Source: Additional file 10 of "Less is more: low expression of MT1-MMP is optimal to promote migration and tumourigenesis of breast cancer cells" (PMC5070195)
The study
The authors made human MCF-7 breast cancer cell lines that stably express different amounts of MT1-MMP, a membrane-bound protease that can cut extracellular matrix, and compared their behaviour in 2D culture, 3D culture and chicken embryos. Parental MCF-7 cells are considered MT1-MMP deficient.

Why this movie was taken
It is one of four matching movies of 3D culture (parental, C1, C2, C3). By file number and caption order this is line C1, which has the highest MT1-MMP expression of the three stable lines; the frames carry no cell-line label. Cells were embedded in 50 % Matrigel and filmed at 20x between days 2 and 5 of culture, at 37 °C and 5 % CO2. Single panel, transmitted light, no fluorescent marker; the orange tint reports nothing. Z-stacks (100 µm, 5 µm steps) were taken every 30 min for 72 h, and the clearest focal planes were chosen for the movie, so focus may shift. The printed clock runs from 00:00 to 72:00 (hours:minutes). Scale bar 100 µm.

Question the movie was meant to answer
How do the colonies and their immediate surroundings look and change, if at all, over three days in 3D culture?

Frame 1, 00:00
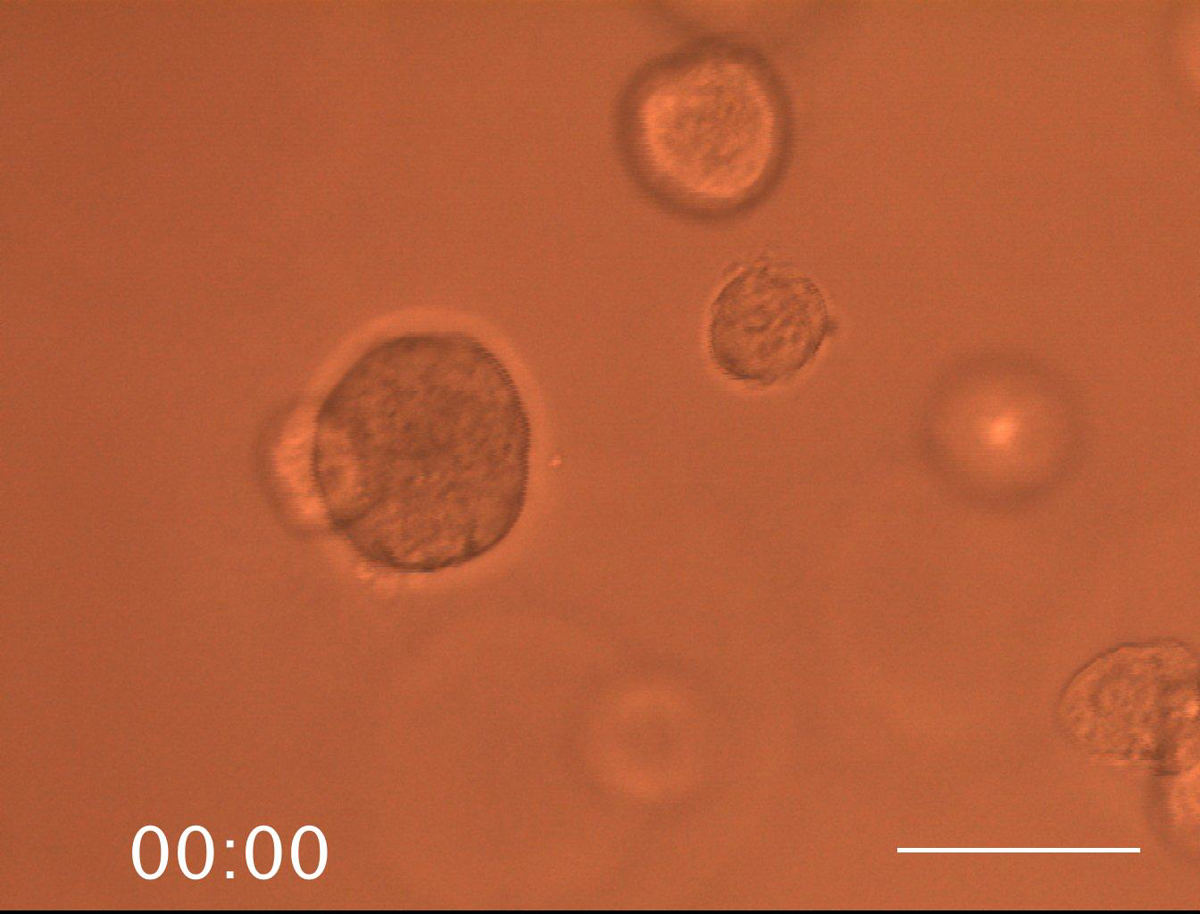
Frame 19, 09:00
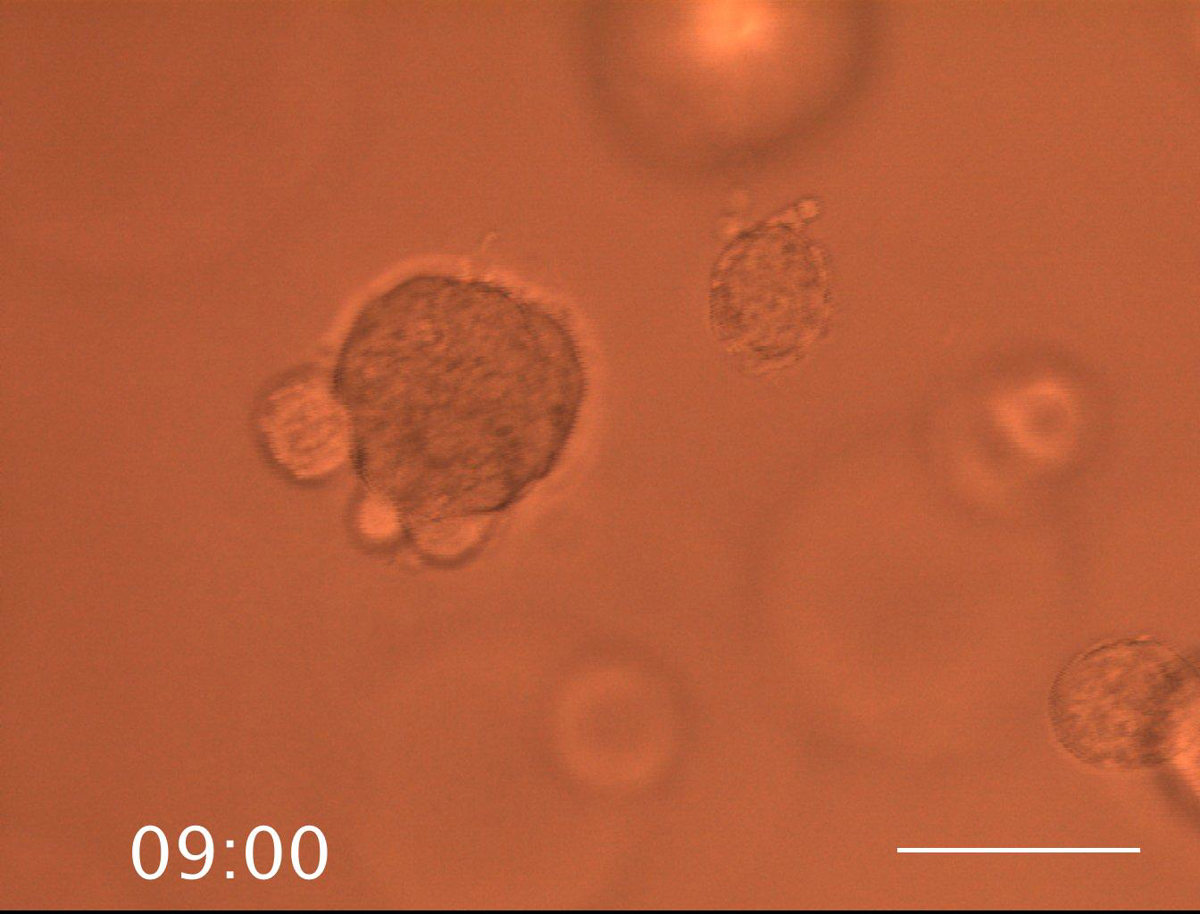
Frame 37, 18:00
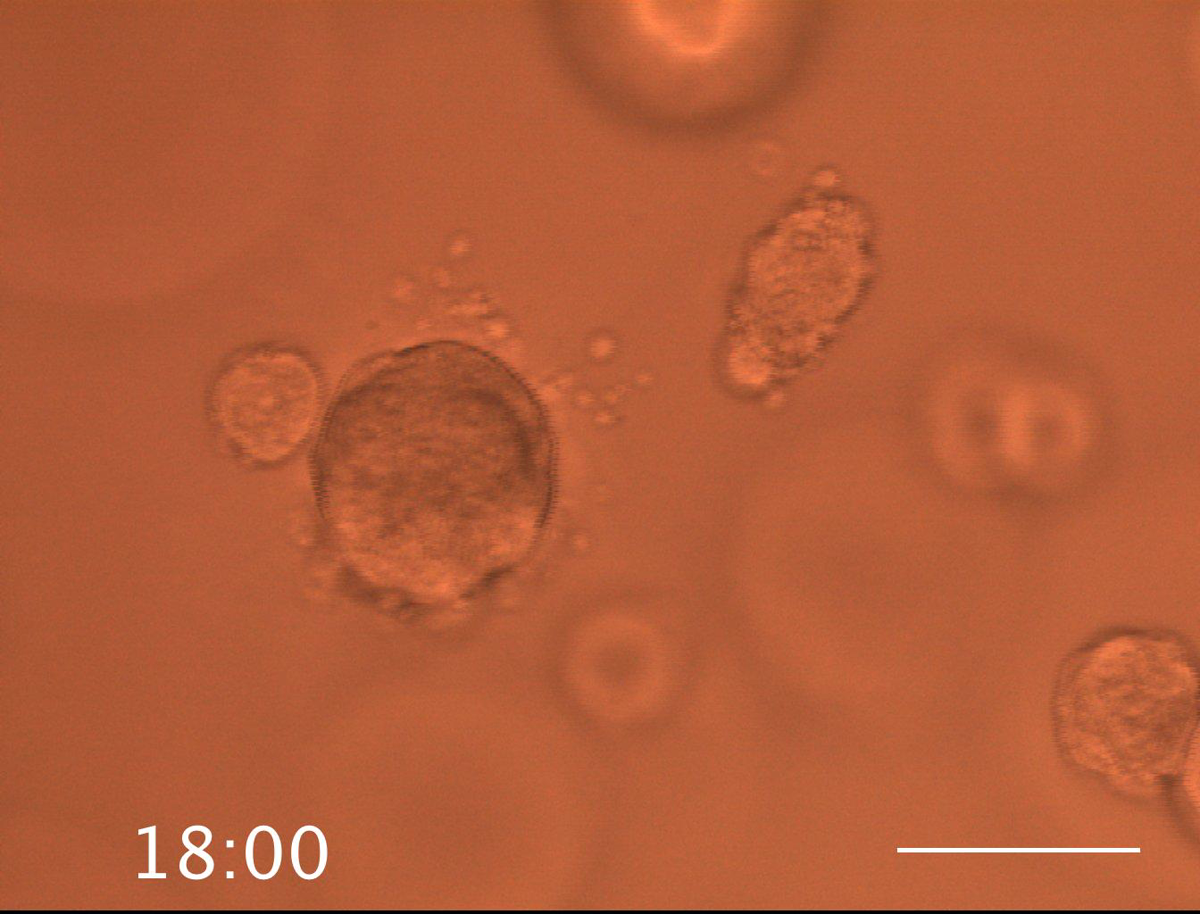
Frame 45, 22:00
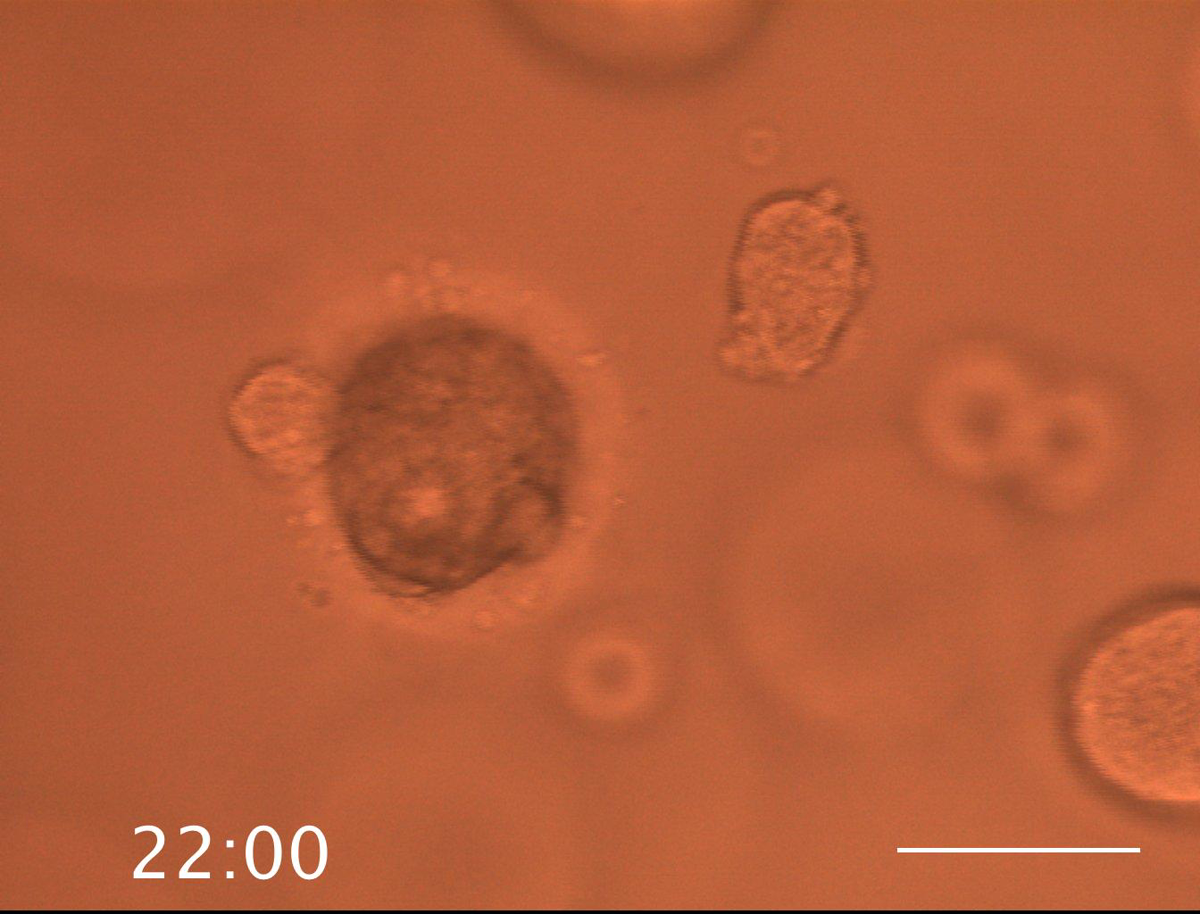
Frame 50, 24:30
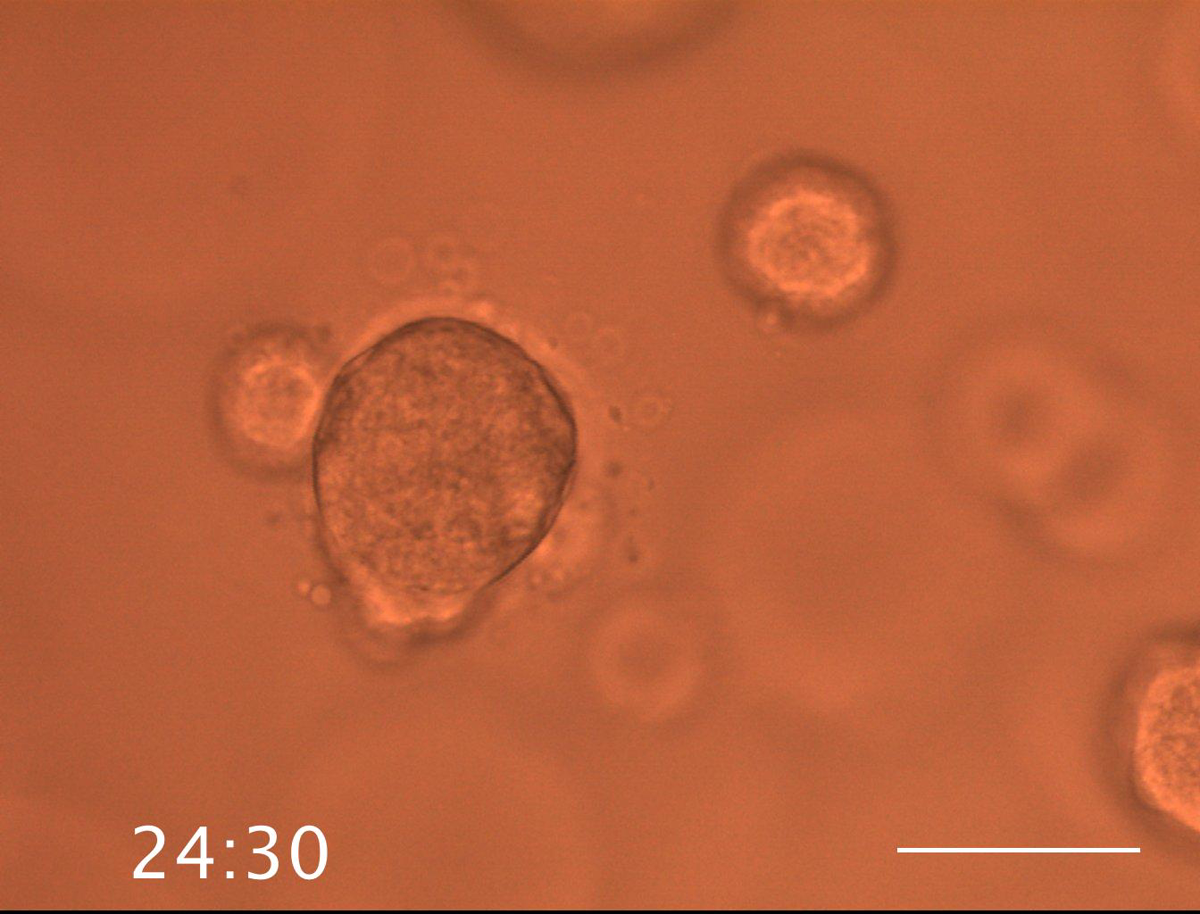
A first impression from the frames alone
Two colonies leave along a similar route about a day apart, as if one follows the other. Seen: the uppermost colony is in focus at 00:00, moves toward the top of the field over the first ~8 h while defocusing to a bright centre, and then drifts sideways. From about 24:30 the smaller free colony takes a similar route: it moves upward, defocuses the same way with a bright centre, then drifts to the same side by 35:00-41:00. The large colony and the field-edge colony do not take this route. The notes treat the smaller colony's travel alone and do not connect it to the first colony. Inference: the second could be following a softened or aligned matrix path left by the first, which would be relevant to a protease-expressing line, or responding to traction or a soluble cue from it. A local gel slump or flow in depth could carry both, although small bodies beside the smaller colony moved much less than it did.

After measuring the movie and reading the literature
Second colony does not clearly follow the first
Two breast cancer cell colonies in a gel move up and then left about a day apart, but the second mostly takes its own line, and since colonies in all four matching movies (including the unmodified cells) meet and fuse, gathering together or coincidence explains this single pair better than path following.

The first reader noticed that the uppermost colony leaves upward and then sideways, and that a smaller one does the same a day later. Both journeys are there. The first colony (A) moved up at 77 deg, then left at 153 deg; the second (B) wandered for 22 h, then moved up at 82 deg and turned left at 133-143 deg. Where they could be tracked, rings near B moved far less than B, so bulk flow is unlikely, though flow at another depth is not excluded.

The claim that B followed A rests on one pair, and the checks do not favour it. B's centre ran 88 to 35 um to one side of A's path during the upward leg. Once within 30 um, its heading matched the path in 2 of 5 samples. Both colonies are cut off by the top edge there and depth is unknown, so this is weak evidence either way. B's sudden defocus at frame 49 is a change of chosen focal plane. Two colonies agreeing on two rough headings is not rare: 12-39 % of simulated fields at 20 deg tolerance.

The other movies suggest a plainer account. At least one fusion is seen in 4 of 4 movies, parental cells included. In C2 two colonies leave about 20 h apart and are absorbed by the same large colony; their headings pointed at it within 45 deg in 3 of 3 and 5 of 6 steps. The same test gives B toward A in 4 of 5 steps. A second dark edge later joins B's outline at the top of the field.

What speaks against convergence is that A kept receding: the distance grew from 84 to about 204 um by frame 55, B's fusion was never seen within the field, and in C3 two colonies approached and parted. I therefore put convergence at about 50 % and coincidence at 35 %. Attraction, its mechanism and B's partner are untested.

The paper counts shed particles and protrusions. The passages and Figs 9, 10, 14 and S3 do not mention colony travel or fusion. Coalescence in Matrigel is known; that study calls MCF-7 non-coalescing, so the fusions here, one field per line, are the more useful lead, as a new case of a known behaviour. Depth-resolved tracks over a wider field, with beads, would decide.

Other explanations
1. Coincidence of two independent wanderers, about 35 %. For: in a rough post-hoc simulation, 5-7 colonies with two legs each give some pair agreeing within 20 deg on both legs in 12-39 % of fields (within 40 deg, 60-86 %); A recedes from B throughout. Against: B's movement is sustained and fairly straight. Limit: random turns assumed, timing ignored.
2. B follows a softened or aligned path left by A, about 7 %. For: the late leg projects near A's path; this line is given as high MT1-MMP. Against: the upward leg runs 35-88 um to the side; heading matched the path in only 2 of 5 samples when close; no track is visible; colonies also travel and fuse in parental cells, considered MT1-MMP deficient. The close samples are edge-clipped, so this is weak evidence both ways.
3. Local gel slump or flow at another depth, about 6 %. For: both may change depth. Against: nearby rings moved far less than B. Not excluded.
4. Focal-plane selection: does not produce the sideways travel, but does account for B's abrupt defocus at frame 49.

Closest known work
PMC4366230 (opened, passages; Scherer et al. 2015): aggregates of tumorigenic cells in 3D Matrigel coalesce, smaller ones being drawn non-randomly to larger ones by probe and facilitator cells. Same: whole aggregates move through Matrigel and fuse. Differs: it calls MCF-7 non-coalescing, whereas fusion is seen here in 4 of 4 MCF-7-derived movies, one field each, by day 5. Left as new: only that contrast, which density, gel or passage could explain. No path reuse in the passages read.
PMC5338862 (opened, passages): melanoma coalescence; includes an aggregate moving toward a larger one before a cable forms.
Title and opening only: PMC6590889 (MDA-MB-231 coalescence with fibroblasts) and PMC2897802 (MCF7 organisation in 3D). Searches for followers in matrix tracks gave no colony-scale match in this corpus.

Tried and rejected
Updating-template track of a ring near B in frames 49-62: probably locked onto B's own edge. d1 and the later parts of d2 and d4: poor match. Ring size as a depth measure: the chosen plane changes. Automatic segmentation of the other movies was fragmentary; fusions were judged by eye and C2 centres partly read from plots. Whether the body arriving at frames 91-98 is A: not settled. My earlier 65 % for convergence was lowered after a check showed A-B distance still growing while B moved.

